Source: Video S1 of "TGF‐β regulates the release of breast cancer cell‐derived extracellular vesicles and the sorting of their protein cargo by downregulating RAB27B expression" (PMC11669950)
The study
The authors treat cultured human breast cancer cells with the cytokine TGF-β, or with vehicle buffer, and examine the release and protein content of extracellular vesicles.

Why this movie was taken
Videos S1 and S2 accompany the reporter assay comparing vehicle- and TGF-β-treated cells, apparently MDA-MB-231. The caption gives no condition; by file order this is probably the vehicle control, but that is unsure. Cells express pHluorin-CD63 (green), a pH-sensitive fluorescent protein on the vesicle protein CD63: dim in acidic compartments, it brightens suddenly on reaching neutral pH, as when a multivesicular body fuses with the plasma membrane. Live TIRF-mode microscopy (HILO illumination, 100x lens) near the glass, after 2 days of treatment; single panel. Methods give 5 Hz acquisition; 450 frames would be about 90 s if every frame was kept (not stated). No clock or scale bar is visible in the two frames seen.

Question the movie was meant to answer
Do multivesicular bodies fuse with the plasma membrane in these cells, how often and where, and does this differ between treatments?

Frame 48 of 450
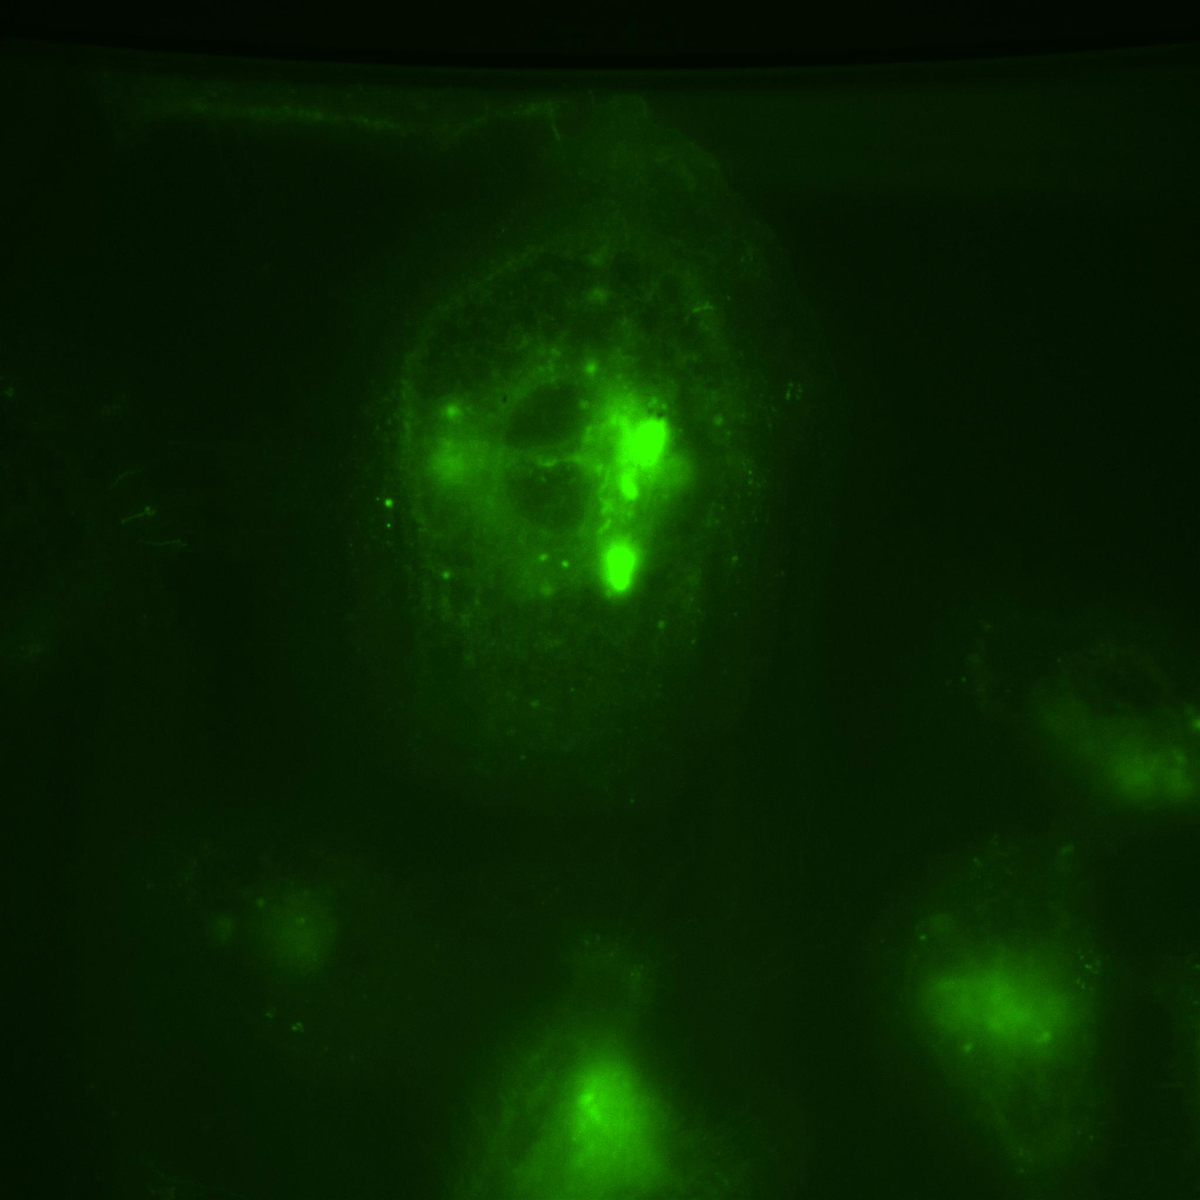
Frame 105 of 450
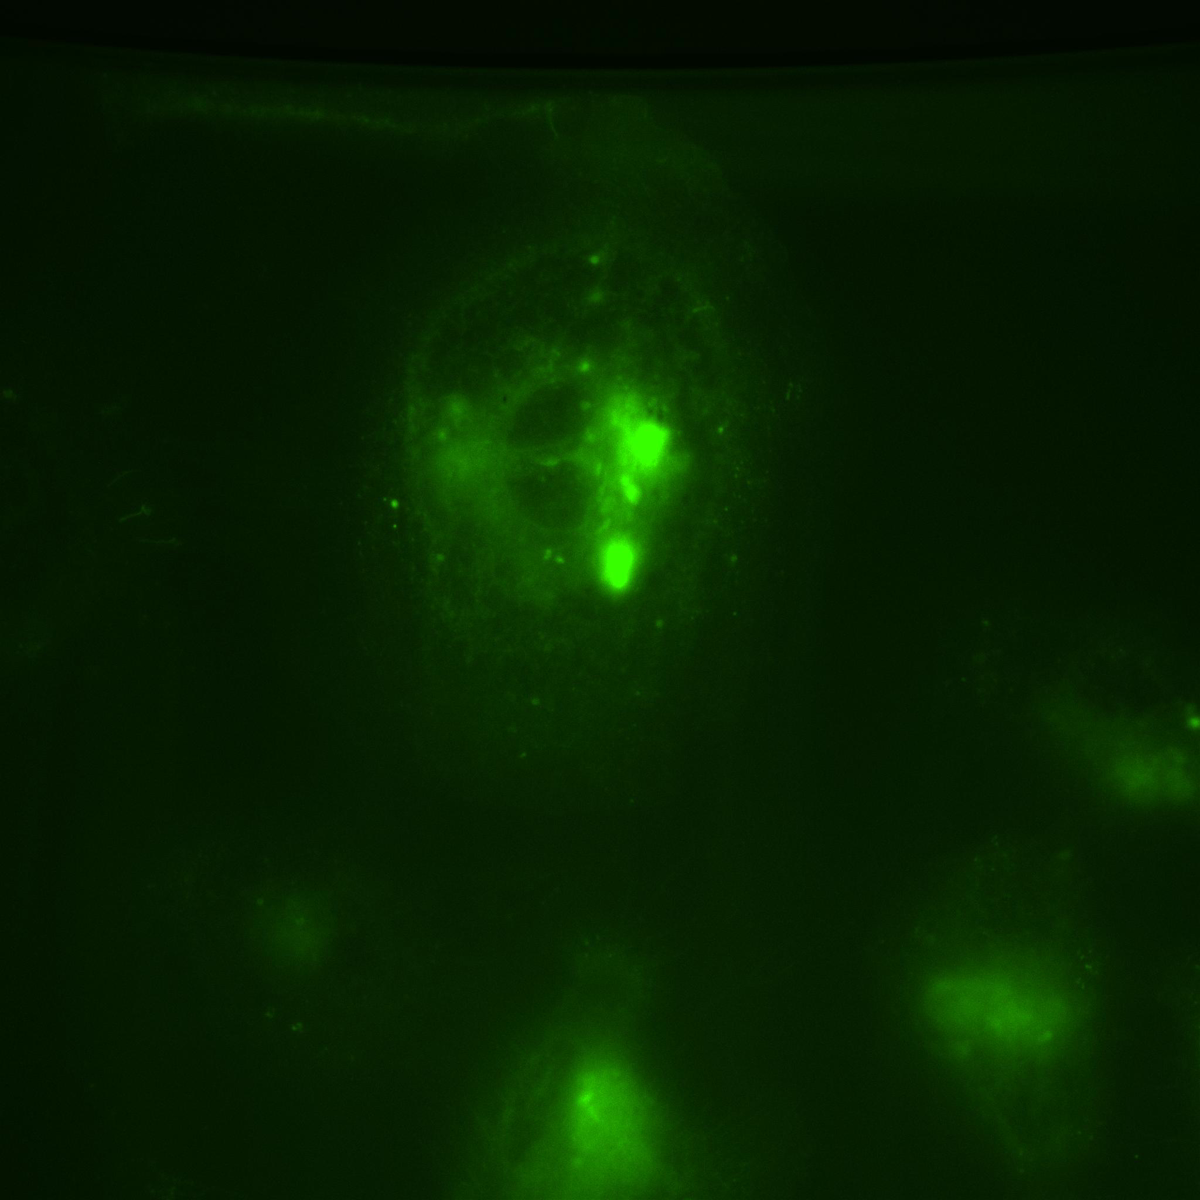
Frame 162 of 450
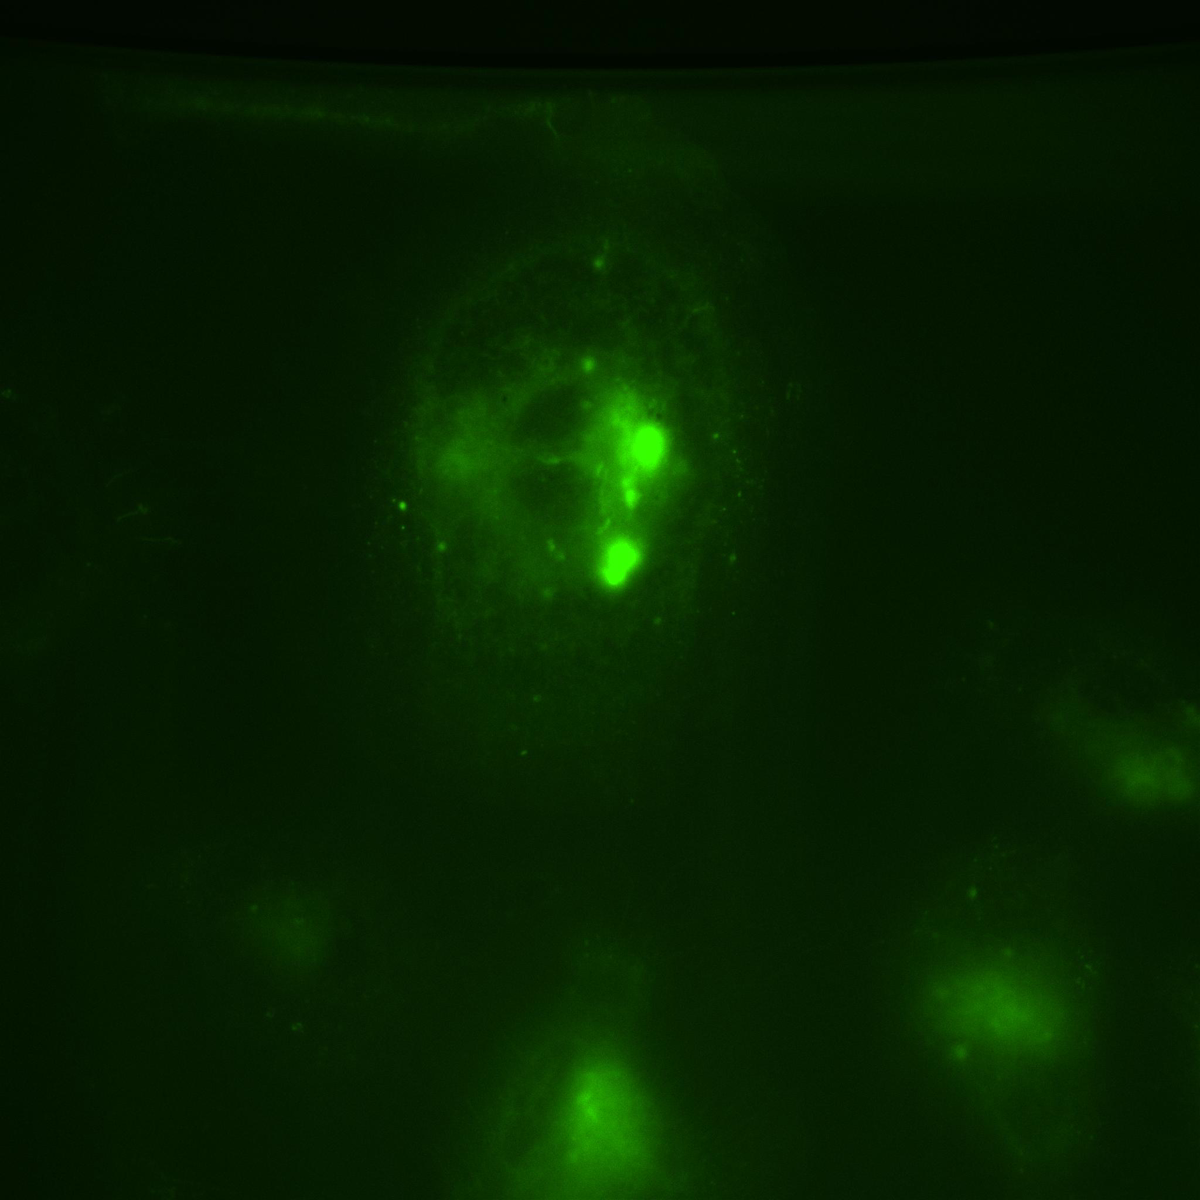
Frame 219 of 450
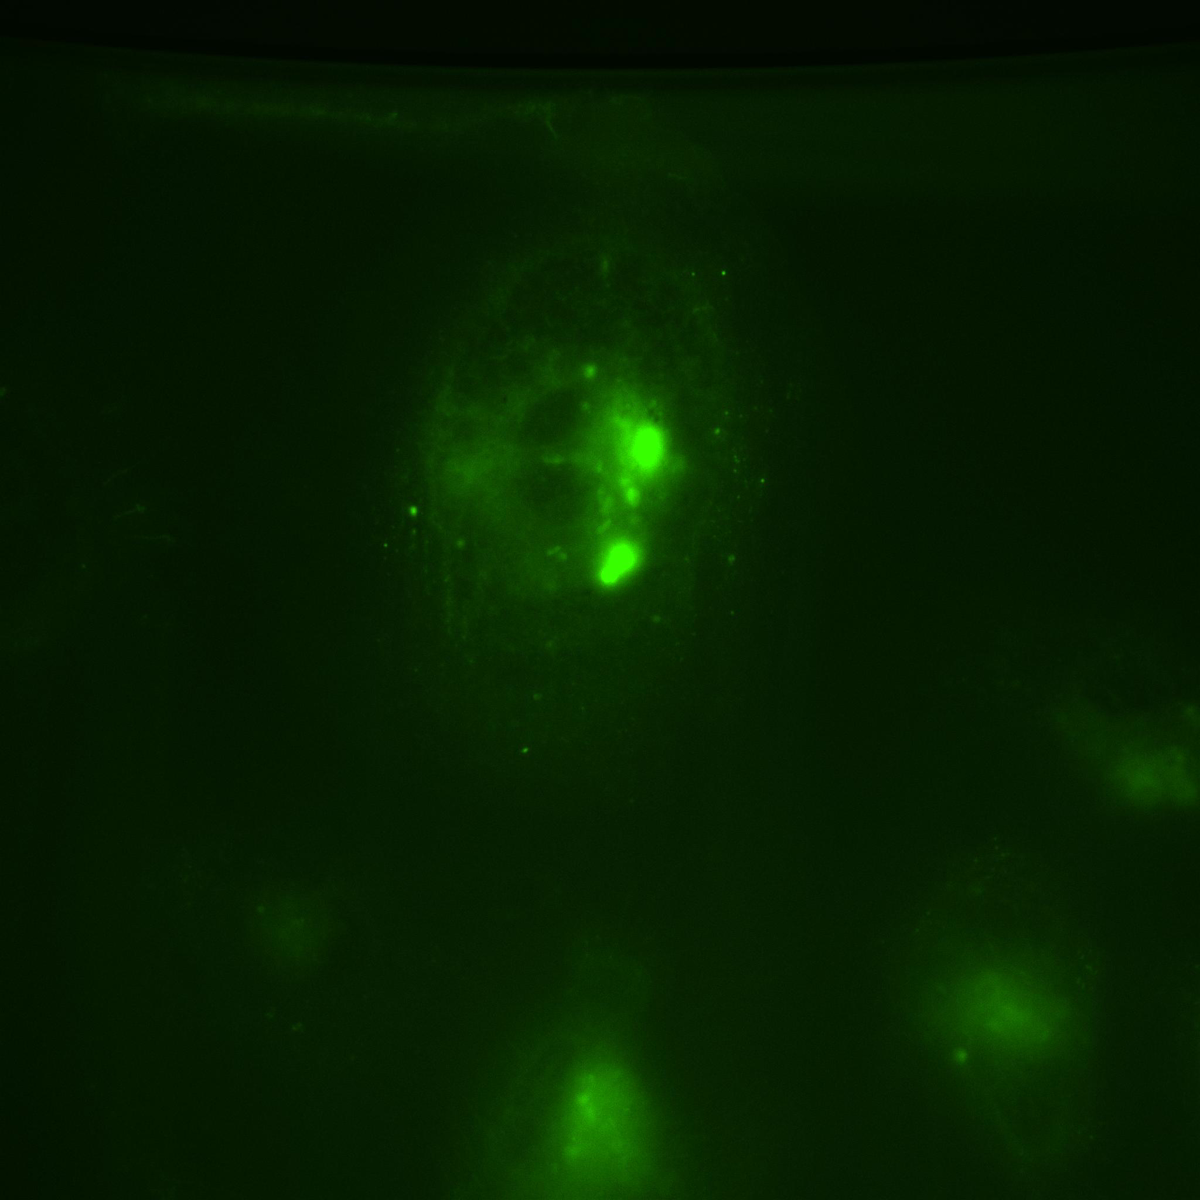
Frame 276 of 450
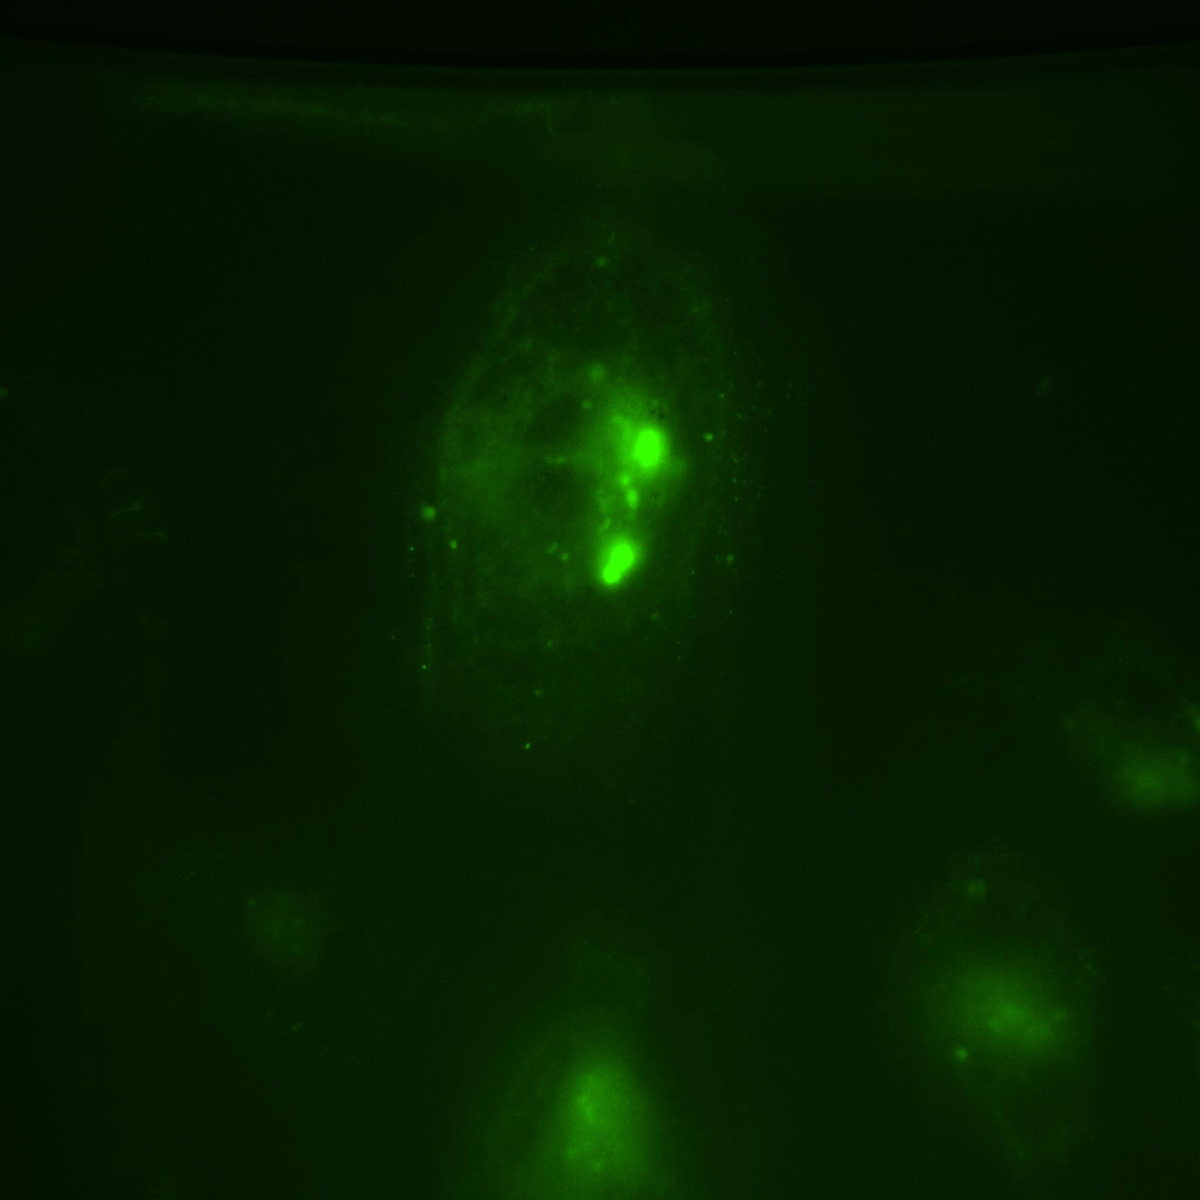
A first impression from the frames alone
CD63 flashes concentrate on the side of the cell that barely retracts. Seen: about 13 of roughly 19 abrupt flashes lie on the right and upper-right side, where resident puncta hardly move. The left-edge punctum creeps inward all movie and only one clear flash was logged at that margin (139). Known: pHluorin-CD63 brightens when an acidic compartment opens to neutral medium, and CD63 vesicle deposition can be polarised in migrating cells. Inference: release sites may be set by stable adhesion, local microtubule capture or the shape of the thin lamella, so a retracting edge may be a poor place to fuse. The flash-rich side is also the side with the bright perinuclear masses, so simple proximity to the endosome store is a competing cause. One cell cannot separate these.

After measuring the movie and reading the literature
Bright vesicle-release flashes favour one cell side
In one filmed breast cancer cell, 24 of 27 bright flashes that mark vesicle release fell on the half that mostly stays still, but only 3 of 12 dim flashes did, many came from the same few patches, and whether the pulling-in edge is the reason was not tested.

Not tested here: whether edge retraction causes the pattern. That needs many cells and adhesion, microtubule and membrane markers. What follows concerns one cell.

When a multivesicular body opens at the surface, its acidic interior is neutralised and pHluorin-CD63 lights up. The first reader saw that flashes favour the side that is not pulling in. I curated 39 flashes, about four uncertain. Twenty-seven lie in the right half, which holds half of the ring area (p 0.016). Of bright flashes, 24 of 27 do (p 3e-5); of dim ones only 3 of 12, the opposite lean. The brightness cut was chosen after the fact. Inserted synthetic flashes were recovered similarly on left and right and early fading was similar, so grossly unequal detection is unlikely; a slightly raised left membrane is not excluded.

The cell contracts unevenly: a left punctum moves 58 px inward, right and upper-right marks about 0-11 px. But motion and flashing match loosely. The left sector has 4 flashes against 3.7 expected; the deficit lies in upper left (0) and lower left (2). The bottom, which pulls in later, has 9 against 5.7, although most preceded its fast phase. The slow top and lower right have few.

Two plainer features account for much. Flashes repeat in patches: seven near (700, 260) and five near (745, 470). Clustering exceeds chance within the right half (p 0.005), though that null band was rather wide. Counting patches, 10 of 16 are right (p 0.23), or 9 of 11 bright ones (p 0.03). Also, the bright CD63 masses lie about 90 px from the right band and 176 px from the left. Matching for this and depth leaves 24 bright flashes against 19.2 expected (p 0.004, not independent; 0.09 by bright site). Against the store as sole cause, the lower right is equally near and has three.

Video S2 does not repeat it: 7 of about 9 flashes lie left, not significant (p 0.10), and neither side retracts clearly. S3-S5 show red signal only. 

The source paper plots fusion rate per cell (Figs 1h, 2f); no site map was found in what I read. The Fig S1c image was not seen, only its legend. Verweij found no preferential sites; Sung tied CD63 bursts to forming adhesions and front deposition; RAB6 cargo uses hotspots near adhesions. Left as new is one cell with repeat patches and a bright-event bias.

I commit to patches helped by the store (about 50%), with optics or chance 35% and retraction 15%.

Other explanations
1) Retraction suppresses fusion, or stable adhesion promotes it (about 15%). For: median local inward motion is 1.3 px per 75 frames at bright flashes against 2.0 over the grid; fast UL has 0 flashes; bright 1 of 27 on L+UL+LL. Against: dim flashes sit where motion is 2.9; D moves in at 5-8 px late on and has 9 flashes, more than area predicts (though most came before the fast phase, and one very bright one, 431, during it); L has 4 against 3.7 expected; slow U and LR are flash-poor. Motion and side are inseparable in one cell.
2) Nearness to the CD63 store: contributes; bright bias remains after matching (p 0.004, not independent), and LR argues against it as sole cause.
3) Optics (part of the 35%). Large differences in detection or light are unlikely. A slightly raised or defocused left and bottom membrane is untested and would explain why only bright flashes are biased.
4) Chance in one cell (part of the 35%): 16 sites p 0.23; bright sites p 0.02-0.03, with a brightness cut chosen after the fact.
5) Moving puncta counted as flashes: excluded for most of the curated set by strips; about 4 of 39 uncertain.

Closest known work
Nearest: PMC5839777 (Verweij 2018; opened, passages). Same kind of assay; fusion scattered over the membrane, no preferential sites despite perinuclear CD63 endosomes, perhaps because those cells migrate poorly. Left as new: one cell with repeat patches and a bright-event side bias.
PMC4435734 (Sung 2015; opened, passages): CD63-pHluorin bursts precede adhesion formation in spreading cells. Does not, in the passages read, compare stable with retracting margins.
PMC7190671 (Sung 2020; opened, passages): new CD63 deposits at the front of migrating cells; rear release not ruled out. 
PMC6605799 (Fourriere 2019; opened, passages): post-Golgi RAB6 exocytosis at hotspots near focal adhesions, other zones silent; different cargo.
PMC6080937 (MDA-MB-231, Munc13-4; not opened, search result only).

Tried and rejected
The first detector could miss flashes beside resident left-edge puncta; a second one scoring jumps above the local maximum was added. Its extra left candidates (107, 137 at x438, 158, 186, 202, 235, 245) were moving or slowly brightening puncta. A left candidate at 241 (486, 293) also appeared abruptly but then moved, and was left out; counting it would add one upper-left event. Edges from steepest intensity drop were unstable; phase correlation lost some points (LL, U), so template matching was used. The first store mask included a neighbouring cell; it was restricted and re-run. No repeated frames. Late counts fall (18, 16, 5 per third) with bleaching, so time trends are not interpreted. In S2, floating particles and moving filopodia were rejected by eye.

